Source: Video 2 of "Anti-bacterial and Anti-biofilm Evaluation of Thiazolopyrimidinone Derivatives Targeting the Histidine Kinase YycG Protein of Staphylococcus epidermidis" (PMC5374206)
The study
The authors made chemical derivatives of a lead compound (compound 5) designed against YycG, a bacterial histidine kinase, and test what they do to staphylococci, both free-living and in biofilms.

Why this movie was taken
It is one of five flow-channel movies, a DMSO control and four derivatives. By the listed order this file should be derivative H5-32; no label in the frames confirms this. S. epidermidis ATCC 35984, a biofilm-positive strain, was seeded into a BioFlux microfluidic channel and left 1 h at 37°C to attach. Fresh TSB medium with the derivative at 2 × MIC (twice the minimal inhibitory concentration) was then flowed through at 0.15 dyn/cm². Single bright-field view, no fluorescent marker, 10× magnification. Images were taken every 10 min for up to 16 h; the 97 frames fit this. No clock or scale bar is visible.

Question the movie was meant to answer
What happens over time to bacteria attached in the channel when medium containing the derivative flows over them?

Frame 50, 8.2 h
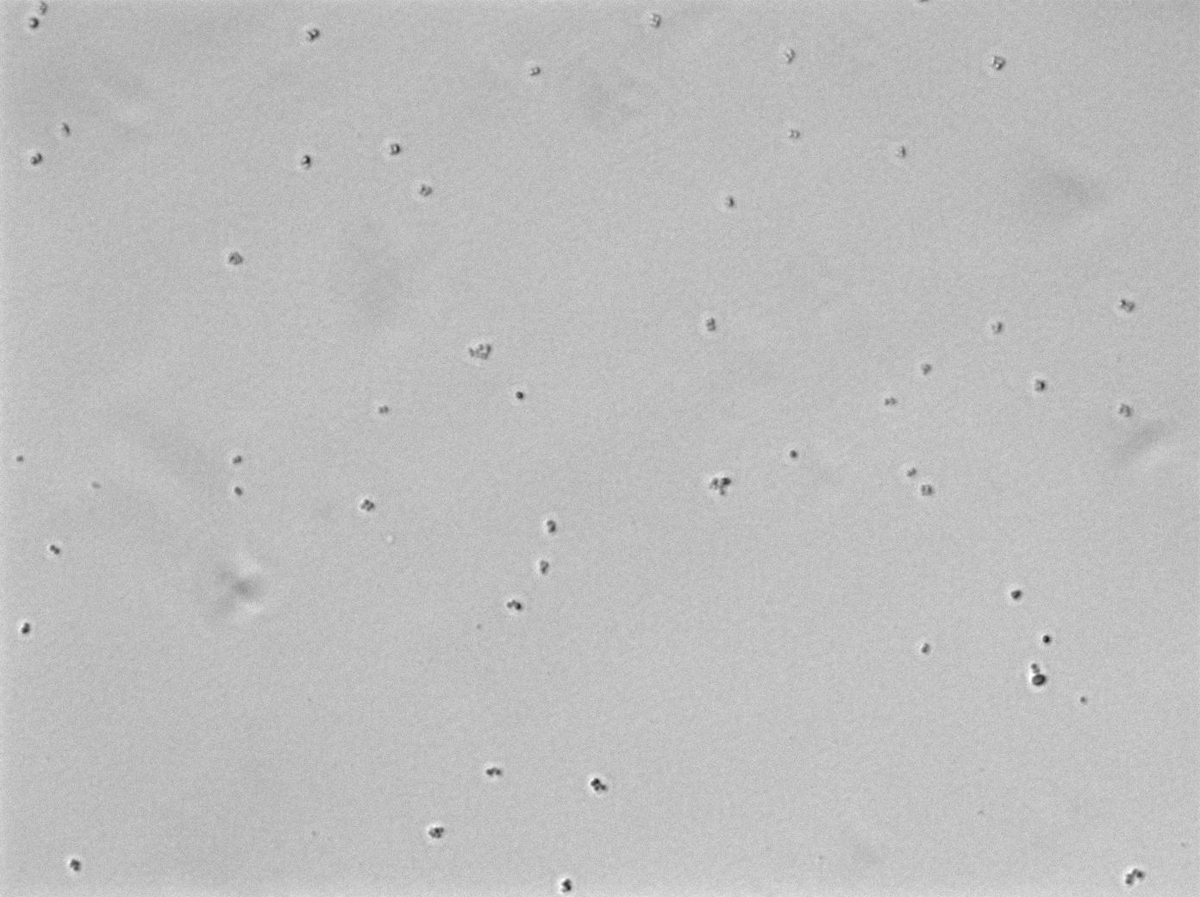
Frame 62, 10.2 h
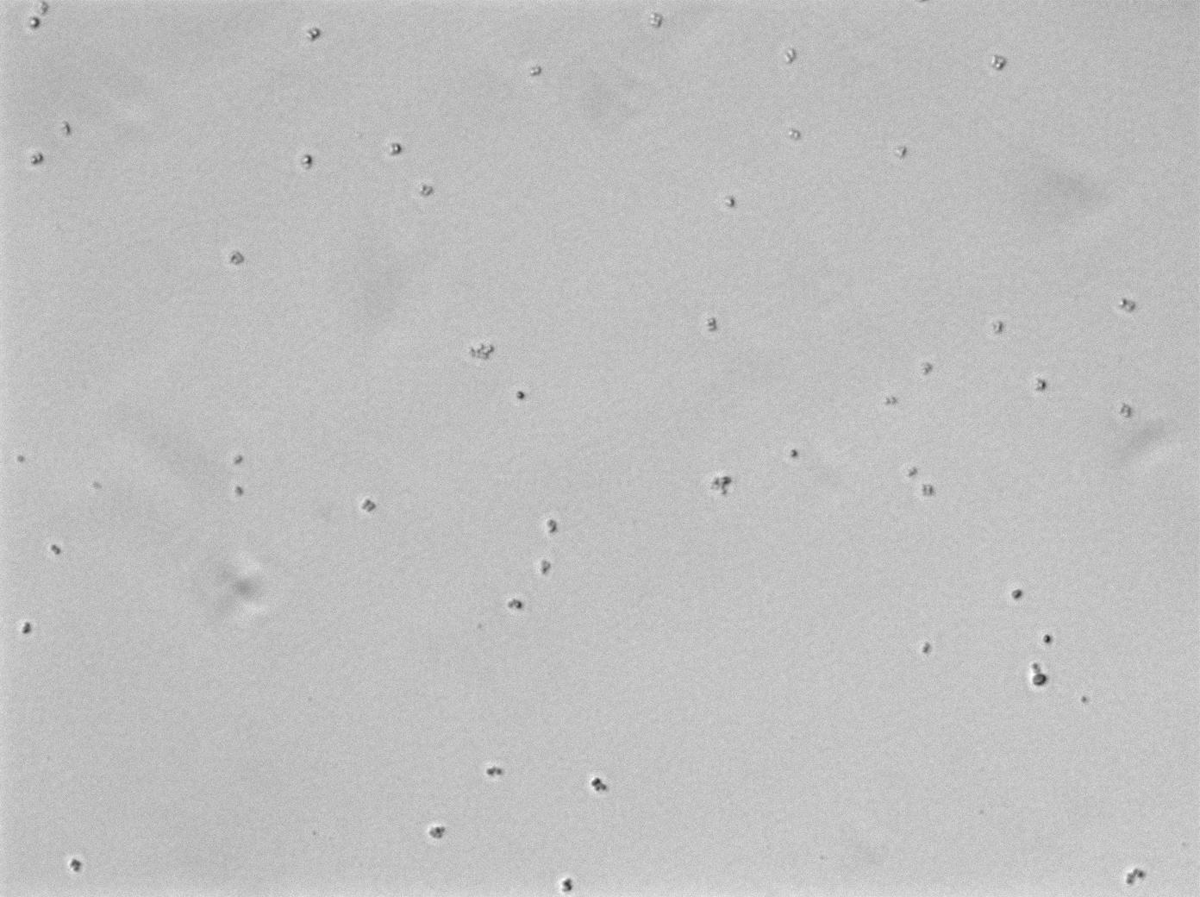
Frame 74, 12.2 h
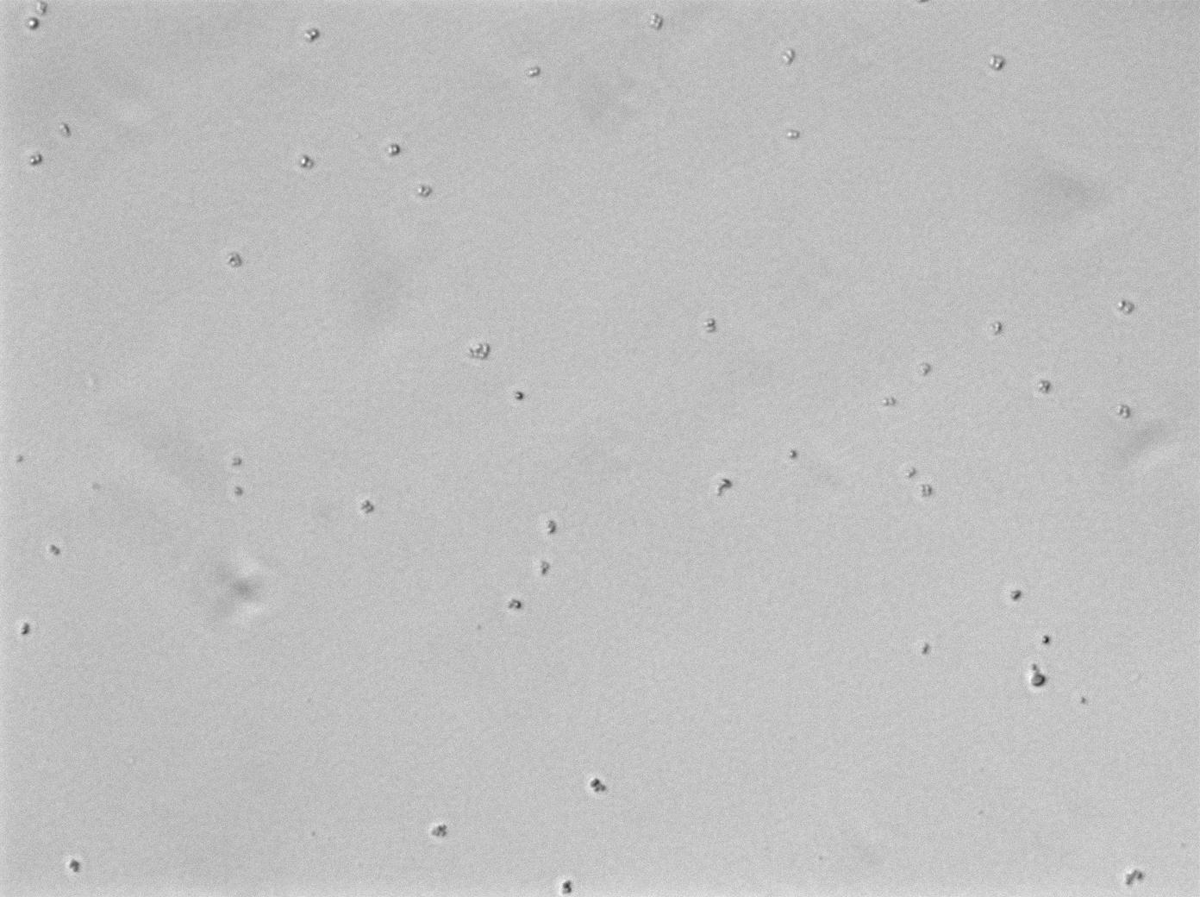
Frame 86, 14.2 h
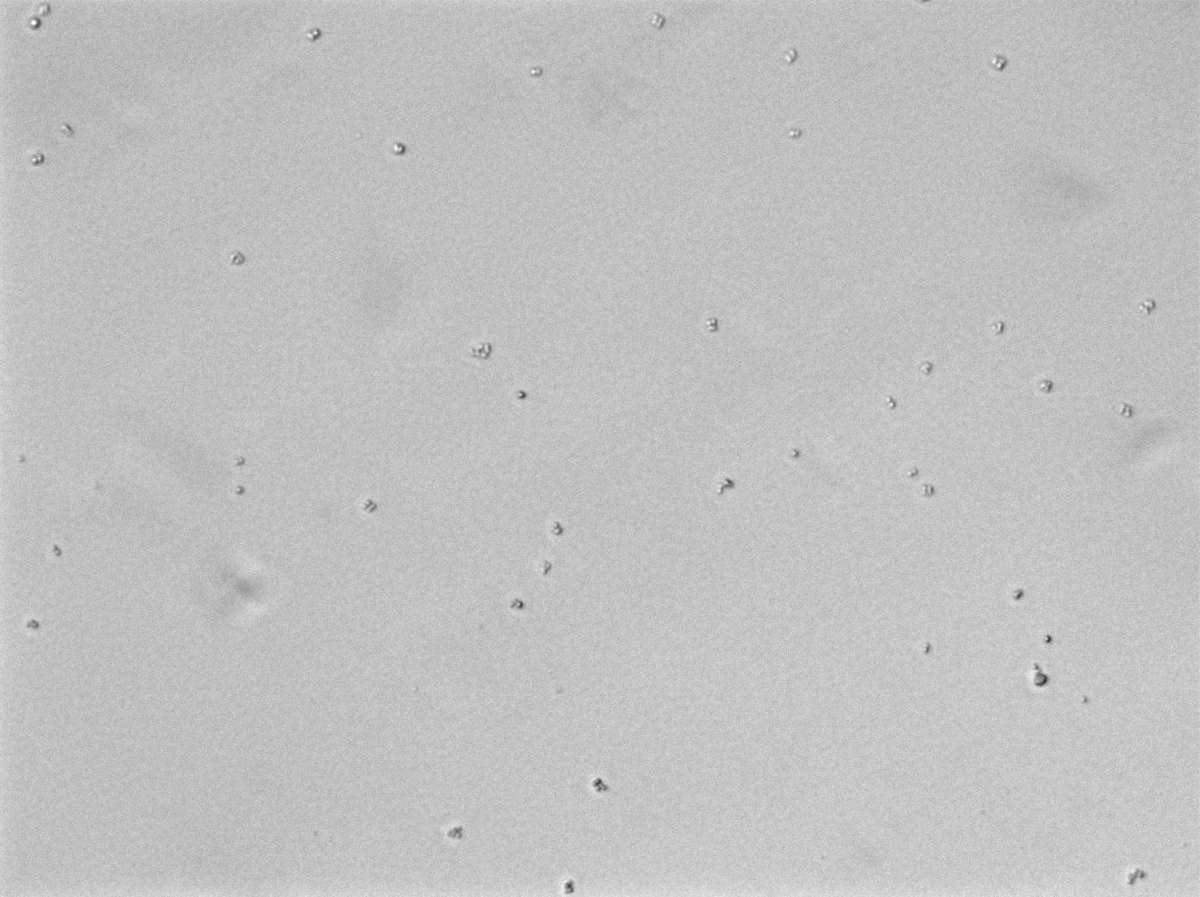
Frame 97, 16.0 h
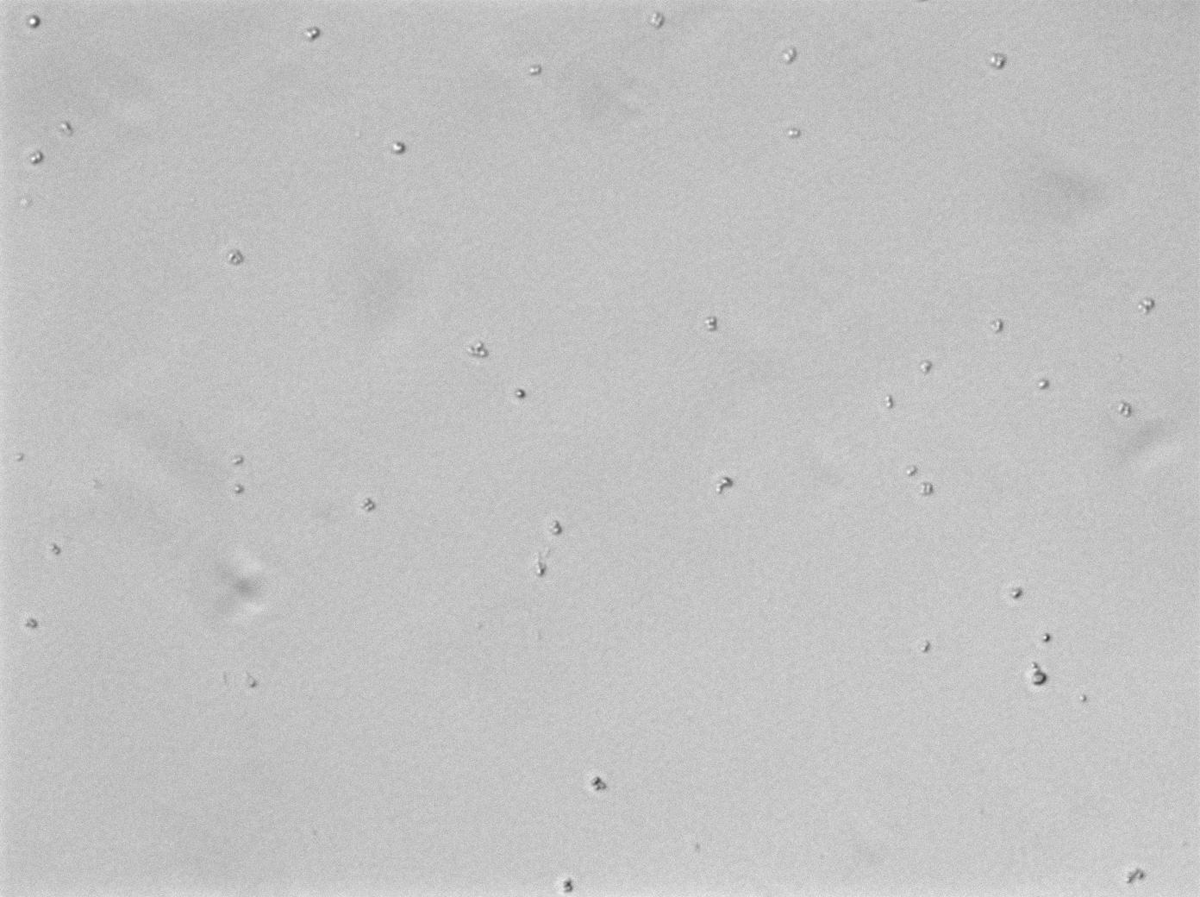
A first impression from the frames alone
Clusters creep the same way before some let go, as if adhesion becomes mobile after hours of fixed anchorage. Seen: after about 12 h several widely spaced clusters shift in roughly the same direction by up to a few coccus widths while most neighbours stay put. The low cluster inches along from 12.7 to 14.5 h and is gone by 15.0 h. The right-edge cluster slips stepwise and stays. Earlier, at 6.8 h, a small pale group stepped the same way and vanished by 8.2 h. Inference: many weak contacts break and re-form under drag, so creep could be a measurable precursor of release and could report decay of adhesins or wall anchors in non-growing cells. The onset after a stable period is not explained by early washout of weak cells.

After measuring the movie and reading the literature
Seven stuck bacterial clusters slipped within two hours
In one flow channel, 7 of 51 stuck bacterial clusters slipped or pivoted downstream between about 11.7 and 13.7 h, and 5 of the 7 stayed attached to the end; similar small slips occur in the first hours in all four treated channels, so the late timing may reflect a local disturbance.

What could not be tested comes first. The movies carry no pressure record, there is one channel per compound, and the DMSO channel grows, so it gives no still, untreated clusters to compare. Why the clusters moved, and whether the compound matters, stay open.

The motion itself is real. After one hour of attachment about fifty small clusters of S. epidermidis sit in this channel without growing. With drift removed (noise 0.16 px), 7 of 51 clusters stepped 3-7 px toward +x between frames 71 and 83. The low cluster went on to 21 px, about three coccus widths, and vanished at frame 91; the right-edge cluster hopped twice and stayed. The pale group at 6.8 h also stepped and was lost. At least four of the seven turn as they move, so this is pivoting or rolling by about one coccus more than smooth creep.

Direction supports drag. Channel walls are horizontal in Figure 3, and over four derivative movies 24 of 25 area-stable movers go +x. The area filter was set after seeing the data. Without it 42 of 63 events go +x, and four of five other clusters stepping late in this movie went the other way. Splitting or fading may explain those, but they were not each resolved. The inlet side is inferred.

Mobility is not new after long anchorage. Steps occur in the first three hours in all four derivative movies. What is special is a burst: five first steps in five frames, with two losses at frames 73-74. Videos 3-5 show no burst. A disturbance local to this channel fits such timing better than slow, independent loosening, but no extra debris was seen and the scan test is post hoc.

Slip as a forerunner of release is only suggestive. The pooled test gave 8 of 25 movers lost against 1.6 expected, but strips confirm 5 of those losses. In the flagged window it was 2 of 7 against 6 of 44, P=0.30, and four of eight late losses came without any earlier shift.

The parts of the paper I read do not mention such motion. The nearest paper opened, on this same strain, describes tethers that detach and re-attach, without flow or compound. What remains new is slip along the flow axis in treated, non-growing clusters. Logged pressure, replicate channels, faster imaging and killed cells under the same shear would decide.

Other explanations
1. Stage drift. Against: the movers step 3-7 px relative to neighbours with 0.16 px noise, visible in strips. Under 2%.

2. Change of cluster make-up or optics moving the centroid. For: five unfiltered clusters, four toward -x; the middle cluster (710,475) loses its left part at f70-72; contrast fades over time. Against, for the seven: area stable and strips show the body displaced. About 5-10% for the main result.

3. Flow, pressure or bubble disturbance at f71-75. For: timing in separate places, two losses at f73-74. Against: no transient-object spike, steps go on to f86, no burst in Videos 3-5. Whether channels ran together is unknown: stage jitter of this movie does not match the others at zero lag, about 0.55 at one frame of lag. About 45% for the burst; untested.

4. Time- or drug-dependent decay of adhesion. For: late onset in clusters that do not grow. Against: early steps in all four derivative movies, 3 late movers in total in Videos 3-5, weak link to loss. About 20%; untested.

5. Chance clustering of rare slips. For: the scan test is post hoc. Against: P=0.002 and 0.0005. About 10%.

6. Focus change. It acts on the whole field and does not step single clusters. Under 3%.

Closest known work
Nearest opened: PMC5491521 (passages). Same: S. epidermidis ATCC 35984 is among its strains; cells are held by many tethers that detach and re-attach, and a few strongly vibrating bacteria shift several micrometres. Differs: flow arrested, no compound, recordings of seconds, shifted cells never detached. Left as new: slips along the flow axis in non-growing, compound-treated clusters over 16 h, with some release.

PMC5974025 (passages opened): Acinetobacter clumps in laminar flow; its reference list includes stick-and-roll adhesion of E. coli. No late slip before release in what I read.

PMC7531952 (passages opened): heated flow on S. epidermidis biofilm; no slip of single clusters in what I read.

Not opened: PMC11280353 (S. aureus in BioFlux), PMC7355866 and PMC10746227 (WalRK), seen as search openings only. Ten searches showed no paper on slip before release in drug-arrested staphylococci; that is a limited search.

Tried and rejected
Whole-image phase correlation as drift reference: fixed optical blemishes can bias it, so median cluster motion was used. A first batch analysis gave no output and was rerun in parts. Events with area change above 16% were set aside as possible splitting or merging; their directions are reported. One accepted event (main #32) was a fixed blemish, removed from the pooled test. Tracker losses of main #13 and #37 were false and treated as retained. Video 5 #17 was a false loss and Video 3 #18 ambiguous; both were found only after the pooled test, which could not be rerun. Larger size as the cause of slipping: mover areas overlap the others.

